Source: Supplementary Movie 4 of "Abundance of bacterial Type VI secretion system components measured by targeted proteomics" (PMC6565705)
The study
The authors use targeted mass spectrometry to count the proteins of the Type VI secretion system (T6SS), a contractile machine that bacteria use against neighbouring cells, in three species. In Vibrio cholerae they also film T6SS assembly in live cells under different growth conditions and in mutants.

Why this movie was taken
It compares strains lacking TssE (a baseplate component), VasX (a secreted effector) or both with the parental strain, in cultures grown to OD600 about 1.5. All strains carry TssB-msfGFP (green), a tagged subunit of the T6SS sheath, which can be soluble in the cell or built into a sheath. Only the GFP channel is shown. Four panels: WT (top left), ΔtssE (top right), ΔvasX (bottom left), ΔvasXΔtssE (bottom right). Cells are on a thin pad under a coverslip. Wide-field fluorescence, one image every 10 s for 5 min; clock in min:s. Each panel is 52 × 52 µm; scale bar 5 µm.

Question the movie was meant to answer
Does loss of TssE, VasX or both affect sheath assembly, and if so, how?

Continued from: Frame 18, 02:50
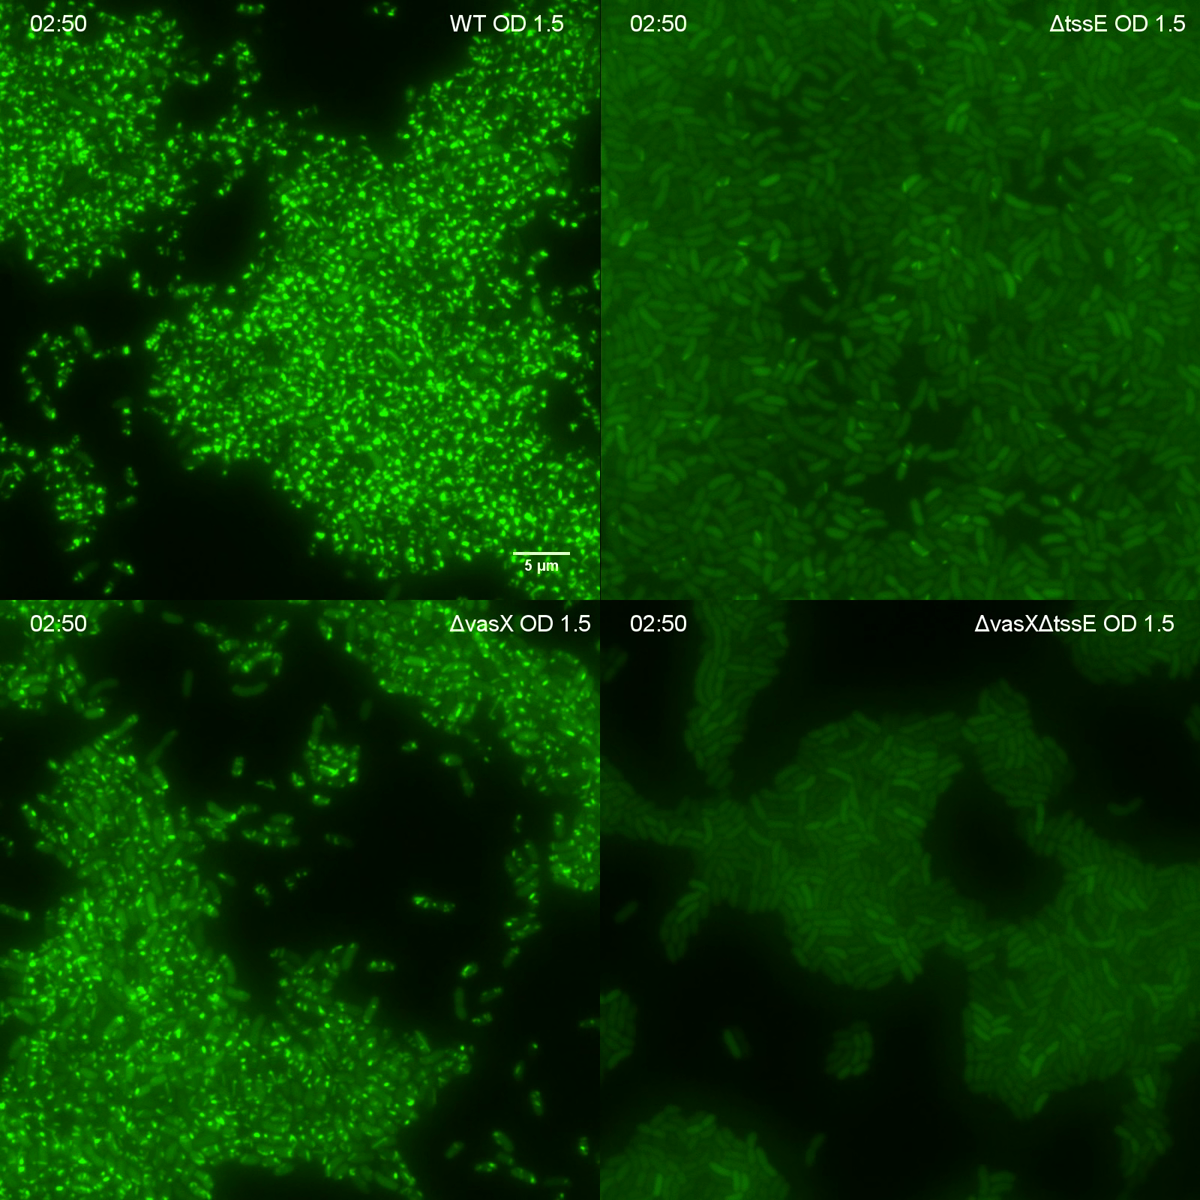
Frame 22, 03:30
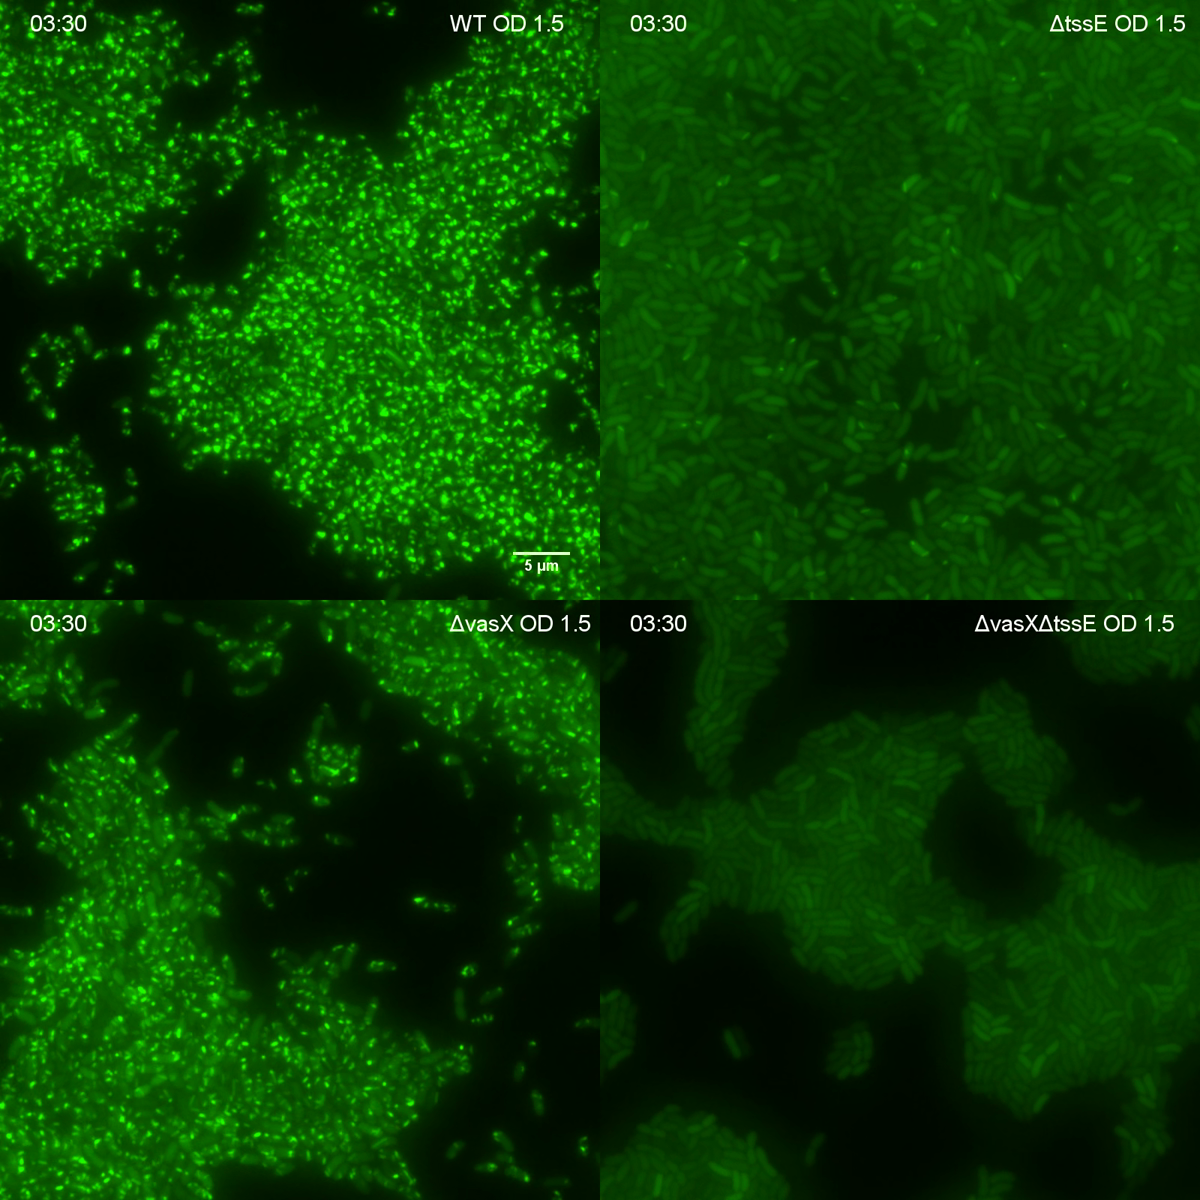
A ΔvasX cell with mostly soluble TssB seems to start building sheath. The curved cell just below the loose cluster near the upper patch, which showed a faint focus earlier, was evenly filled at 02:50. By 03:10 it has faint concentrations in one half, and they are still there at 03:30, as expected if some soluble subunits have entered polymer. The signal is weak and its overall brightness hardly changes. The long cell beside the compact group stays diffuse along most of its length, with foci only at the end touching the group.

A parental cell moves the other way. The small cell lying just off the outlying group had several foci until about 02:30, keeps one bright end at 02:50, and is nearly evenly filled by 03:30. A parental cell can therefore empty its polymer and pass through a diffuse phase, so being evenly filled need not result from VasX loss. Most parental cells remain rich in polymer.

In ΔtssE, the bar that compacted at 02:50 has almost gone by 03:30, again about half a minute from contraction to near-disappearance, while many other rare foci still hold their places. The double mutant remains diffuse, with no visible sheath.

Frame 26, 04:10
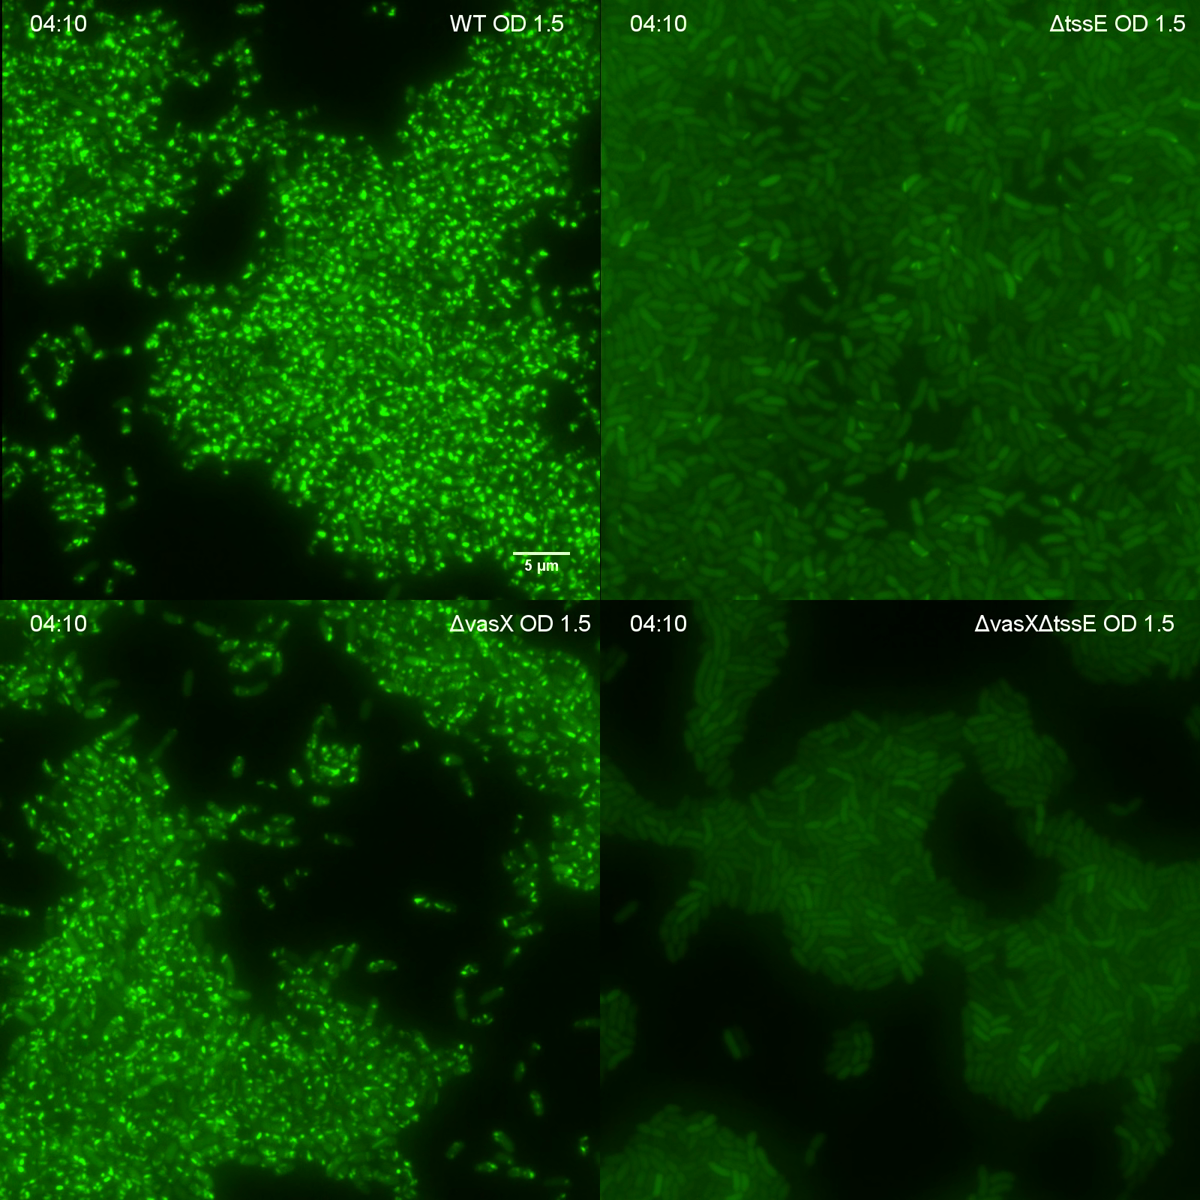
In ΔtssE, one sheath fires and new ones appear. A bar that had crossed its cell unchanged since the start becomes a compact, brighter spot at 04:00. In another cell a long-standing focus vanishes at the same time and the TssB spreads evenly. Two cells that had been evenly filled until now gain a bright focus, at 04:00 and 04:10. New assembly, long waiting, contraction and recycling are therefore all seen without TssE, but each is rare. Most of the other foci are unchanged after four minutes.

Parental cells hold a large, steady share of their TssB as polymer while individual cells cycle. The cell lying off the outlying group, nearly even at 03:30, is again concentrating TssB at one end, and a bar within the group has brightened. Diffuse phases can thus be temporary.

ΔvasX cells continue to gain foci. The long cell beside the compact group now carries foci at the end nearest the group, and the curved cell keeps its faint one. A short cell at the patch edge has done the reverse, losing the last of its several foci to become almost evenly filled by 03:50. The double mutant shows no sheath.

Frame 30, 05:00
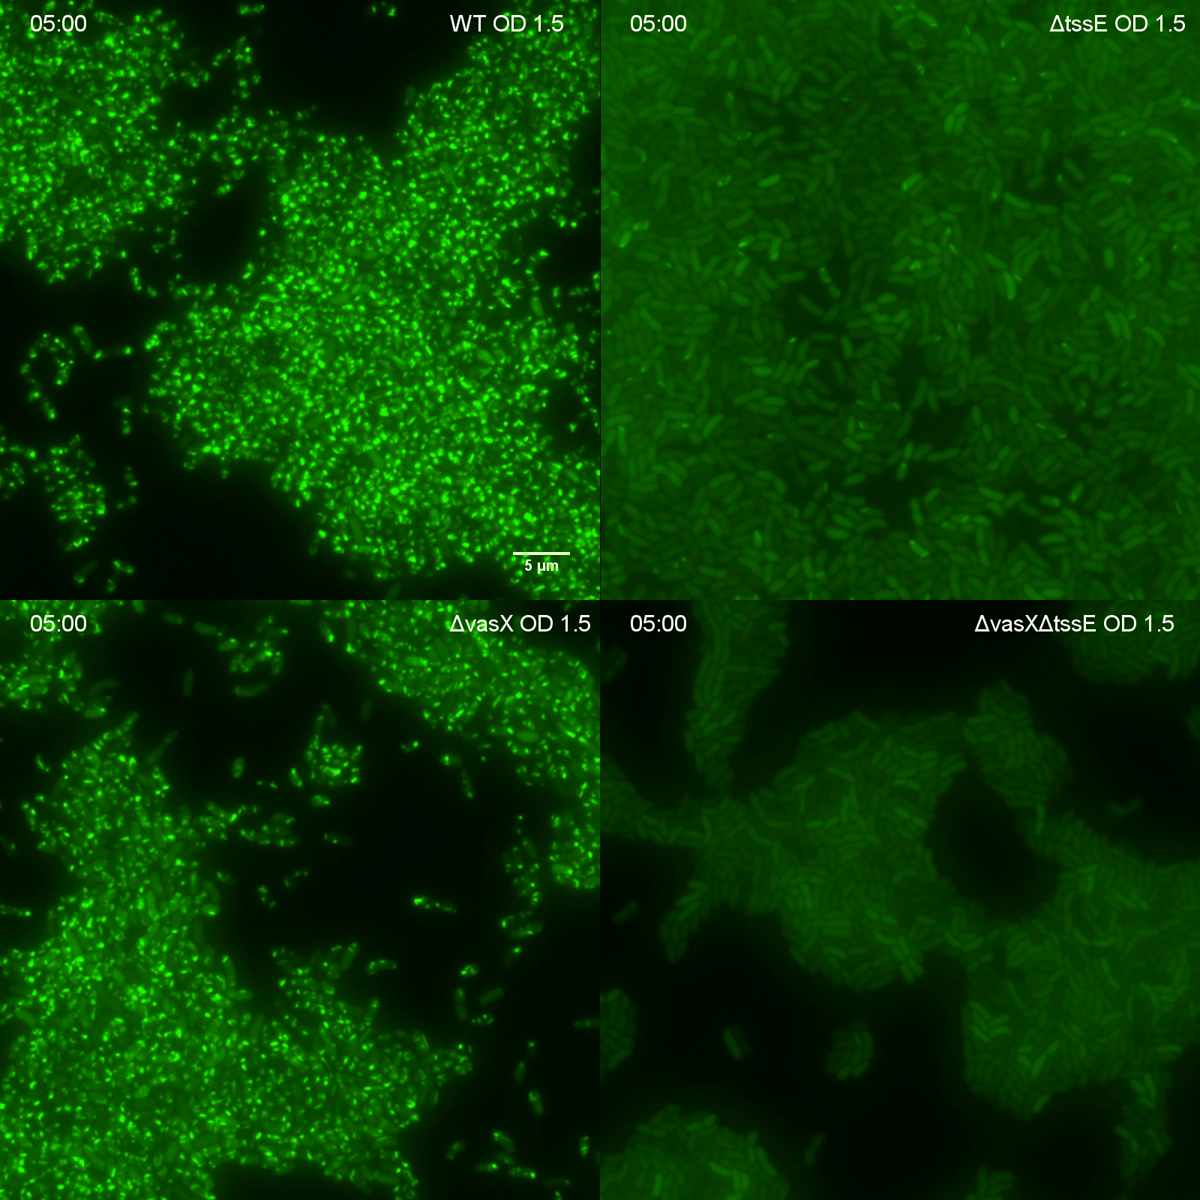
ΔvasX cells end the five minutes with clearly more sheath than they began with: distinct foci across the field have risen by roughly two thirds, while the parental number is nearly unchanged. VasX is therefore dispensable for building sheath, although some cells without it stay evenly filled. In the parental strain, the side-by-side short bars of the outlying group persist with changing brightness, and the cell beside the group now shows foci at both ends after its diffuse phase.

In ΔtssE, the sheath that compacted at 04:00 fades away by 05:00, and the two newly formed foci remain. Of nearly ninety bright foci at the start, about four fifths stay detectable throughout; some fifteen are lost and a handful appear. TssE thus mainly makes assembly frequent, and the few sheaths formed without it can wait for minutes yet still contract and be recycled.

The double mutant stays diffuse throughout, so VasX probably supports the residual assembly. From other work, *V. cholerae* effectors help stabilise rather than initiate the growing sheath, and VasX binds the baseplate proteins TssF and TssK (PMC8668125), so cargo and TssE may both stabilise the baseplate. Fewer cells and a dimmer TssB signal in that strain leave this unproven from this movie.

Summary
Each *V. cholerae* cell shares TssB between a soluble pool and T6SS sheath. From other work, sheath extends from a baseplate, fires its tube, and is then recycled by ClpV. Parental cells were dense with foci and short bars from 00:00 to 05:00, with a nearly constant number; many foci kept their sites for a minute or more, while one outlying cell emptied to a diffuse state by 03:30 and rebuilt foci by 05:00. ΔvasX cells built and dismantled sheath and gained foci steadily, by about two thirds over five minutes. ΔtssE cells held mostly diffuse TssB with rare foci, most of them long-lived. Several of these were bars crossing the cell that stayed unchanged for one to four minutes, shortened to a compact, brighter spot within one 10 s step (01:00, 01:50, 02:50, 04:00), then faded within about a minute. Contraction itself is faster than the sampling, but its before and after states are visible. A few new foci also formed. Double-mutant cells stayed diffuse throughout.

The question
The movie answers largely. Loss of TssE reduces sheath assembly more than tenfold without abolishing it, and the residual sheaths are live: some form, wait, contract and are recycled. Loss of VasX leaves assembly active, but at 00:00 there are fewer foci and more evenly filled cells than in the parent, so a mild defect is likely. Loss of both leaves no visible sheath, suggesting that VasX supports the assembly that remains without TssE. The paper's companion movies agree: the double mutant also lacks foci at OD600 about 0.6, and rare foci are present when vasX is expressed in it. The size of the VasX effect is uncertain, because there is one field per strain, crowding is heavy, and cell density and brightness differ.

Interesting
ΔvasX cells gain polymer during imaging (00:00 to 05:00), in all parts of the field. This is probably not specific to VasX loss: in a companion movie a parental culture at OD600 about 2.2 also gains foci, and ΔvasX cells at OD600 about 0.6 do not. Initiation may be recovering after mounting in some cultures. I am fairly sure of the change, less of its cause, since a focus shift could contribute. Imaging several fields at different times after mounting, with focus locked, would test this.

Residual ΔtssE sheaths wait a long time before firing, yet disassemble promptly once they contract. In small parental groups about 85% of foci keep their sites over 40 s, against about 93% in ΔtssE, so the difference in persistence is modest and crowding may blur it. TssE may help set when a sheath fires as well as whether it starts; that is a guess. Faster imaging of single sheaths in sparse cells of both strains would measure the waiting time.

Neighbouring cells differ: some parental and ΔvasX cells stay evenly filled beside polymer-rich ones, and some are only passing through a diffuse phase. Those that stay diffuse may lack a membrane complex or baseplate component, or be physiologically inactive. I am sure of the heterogeneity, but its cause is a guess. Co-imaging TssB with a tagged membrane-complex or baseplate protein and a viability dye, over longer movies, would show whether these cells ever assemble.

